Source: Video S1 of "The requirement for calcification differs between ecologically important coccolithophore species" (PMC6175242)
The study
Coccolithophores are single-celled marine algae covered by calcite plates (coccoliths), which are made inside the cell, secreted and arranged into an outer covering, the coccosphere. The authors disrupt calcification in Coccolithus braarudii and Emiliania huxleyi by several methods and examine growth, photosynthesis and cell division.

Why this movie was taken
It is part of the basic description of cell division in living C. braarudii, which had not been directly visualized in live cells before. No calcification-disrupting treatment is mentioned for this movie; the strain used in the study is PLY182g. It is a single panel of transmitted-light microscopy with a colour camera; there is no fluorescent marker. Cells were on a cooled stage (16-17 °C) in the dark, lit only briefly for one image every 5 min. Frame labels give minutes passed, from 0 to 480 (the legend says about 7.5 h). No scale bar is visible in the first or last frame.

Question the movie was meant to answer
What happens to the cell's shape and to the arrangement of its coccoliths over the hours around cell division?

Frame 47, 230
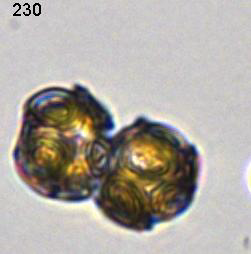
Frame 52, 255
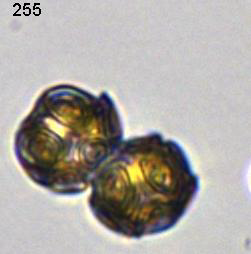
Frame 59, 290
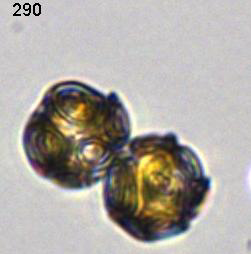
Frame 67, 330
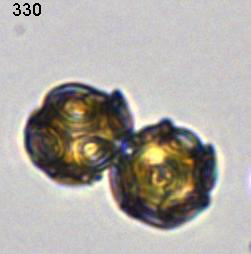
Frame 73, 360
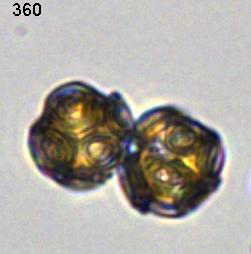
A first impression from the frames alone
Daughters stay joined at a flexible contact for about 4 h after fast cleavage. Seen: the furrow is deep by 230 min, yet the two covered daughters never part by 480 min, although the line joining them swings by tens of degrees. Inference: something holds them but lets them pivot. Candidates are plates of one coccosphere caught on the other, organic surface material, or a thin cytoplasmic bridge with delayed abscission. The coccospheres already turn separately, so final release of a plated pair may be a slow step of its own, distinct from cleavage.

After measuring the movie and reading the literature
Daughter algae stay together hours after dividing
In the one division filmed, the two plated daughters of an armoured alga stayed touching for at least four hours after pinching apart, a delay the authors had already reported and timed.

No test in this movie can say what holds the cells: nothing was pulled, rinsed or stained, and a single pair was filmed. A check of the joint's flexibility also went against the reader and my own first reading.

What is seen is simple. The dividing cell has pinched into two plated daughters by about 230 min, and in 1 of 1 pair they are still together at 480 min. Every frame gives one joined silhouette, and an artificial gap of 4 px would have been noticed. Their spacing stays at 96.7 +/- 1.6 px from 265 min while the line between them turns through 41 degrees. That turn is not by itself a pivot. Three plates followed on the left daughter turn by 25 to 45 degrees with it, and the contact stays beside the same plate to within about 10-15 degrees. Whole-image correlation had suggested that the left daughter hardly turned, but its matches were weaker and I no longer rely on it. The right daughter does bring new plates into view, so some relative motion is likely; I could not measure it.

The reader's inference that release is a slow step after cleavage is correct, and it is the authors' own result. They describe attached daughters that separate 4 to 7 h later, once both shells are complete (n = 4). Fig. 5 shows a joined pair late on, and Fig. S4 follows one until it parts. Pairs are also common in untreated cultures (Fig. 7).

The paper narrows the cause without settling it for normal cells. Cells without plates still stay paired, so plates are not necessary. Persistent pairs in germanium have two nuclei, distinct membranes and touching polysaccharide layers, and the authors infer adhesion by that layer. A brief version of it in normal daughters is the simplest inference. Against a general rule, low calcium did not raise pairing. A thin bridge remains possible, since microtubules span dividing cells; so do caught plates. Resting contact is also not excluded, because an unrelated neighbour sits beside a daughter for hours in Fig. S4.

Verdict: persistence is real, and it is in the source paper. What is left as new is a swing angle from one pair. Gentle flow or stains on normal pairs at timed intervals would decide the cause. Searches found no closer paper.

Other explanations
1. Thin cytoplasmic bridge with delayed abscission, about 15%. For: a microtubule bundle spans both daughters after nuclear separation (Fig. 6, n = 14); a contact fixed beside the same plate fits a bridge. Against: Ge-treated pairs have two nuclei and distinct plasma membranes (Fig. 8d), but normal pairs were not tested.
2. Coccoliths of one shell caught on the other, about 15%. For: plates overlap at the seam, the contact stays beside the same left plate, and a coccolith is dislodged before separation in Fig. S4. Against: decalcified pairs also persist, which shows plates are not necessary, not that they do nothing.
3. Merely resting in contact in still medium, about 10%. For: an unrelated neighbour sits beside a daughter for hours in Fig. S4, and slow drift could turn the pair. Against: constant spacing while the left daughter and the axis turn together suggests coupling, but does not prove it.
4. Image artefact: a gap under about 4 px cannot be excluded; repeated frames are ruled out by the continuing plate motion.

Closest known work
PMC6175242 (source; passages opened, figures viewed): same species, same movie, attachment reported and timed, adhesion by the organic layer proposed for treated cells. Left over: only the swing angle and constant spacing of this one pair. PMC5896503 (passages opened): E. huxleyi plate packing; says full coverage is kept during division; the passages found do not describe daughter attachment. PMC13493860 (passages opened): C. braarudii and bacteria; no daughter attachment in the passages found. Searches 12, 13, 18, 19 and 20 gave nothing closer. Parke & Adams 1960 and Klaveness 1972 were not read.

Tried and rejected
Sliding contact: claimed in my first version from polar correlation and by eye, then contradicted by tracking three plates; withdrawn. Right-daughter rotation by correlation: matches too low to report. Projected seam length, 63 to 92 px: depends on orientation, not used as contact growth. Bright spot at the contact at about 300-440 min: consistent with light between curved edges, not evidence of a thread. About 4 h is a lower limit because the movie ends first.

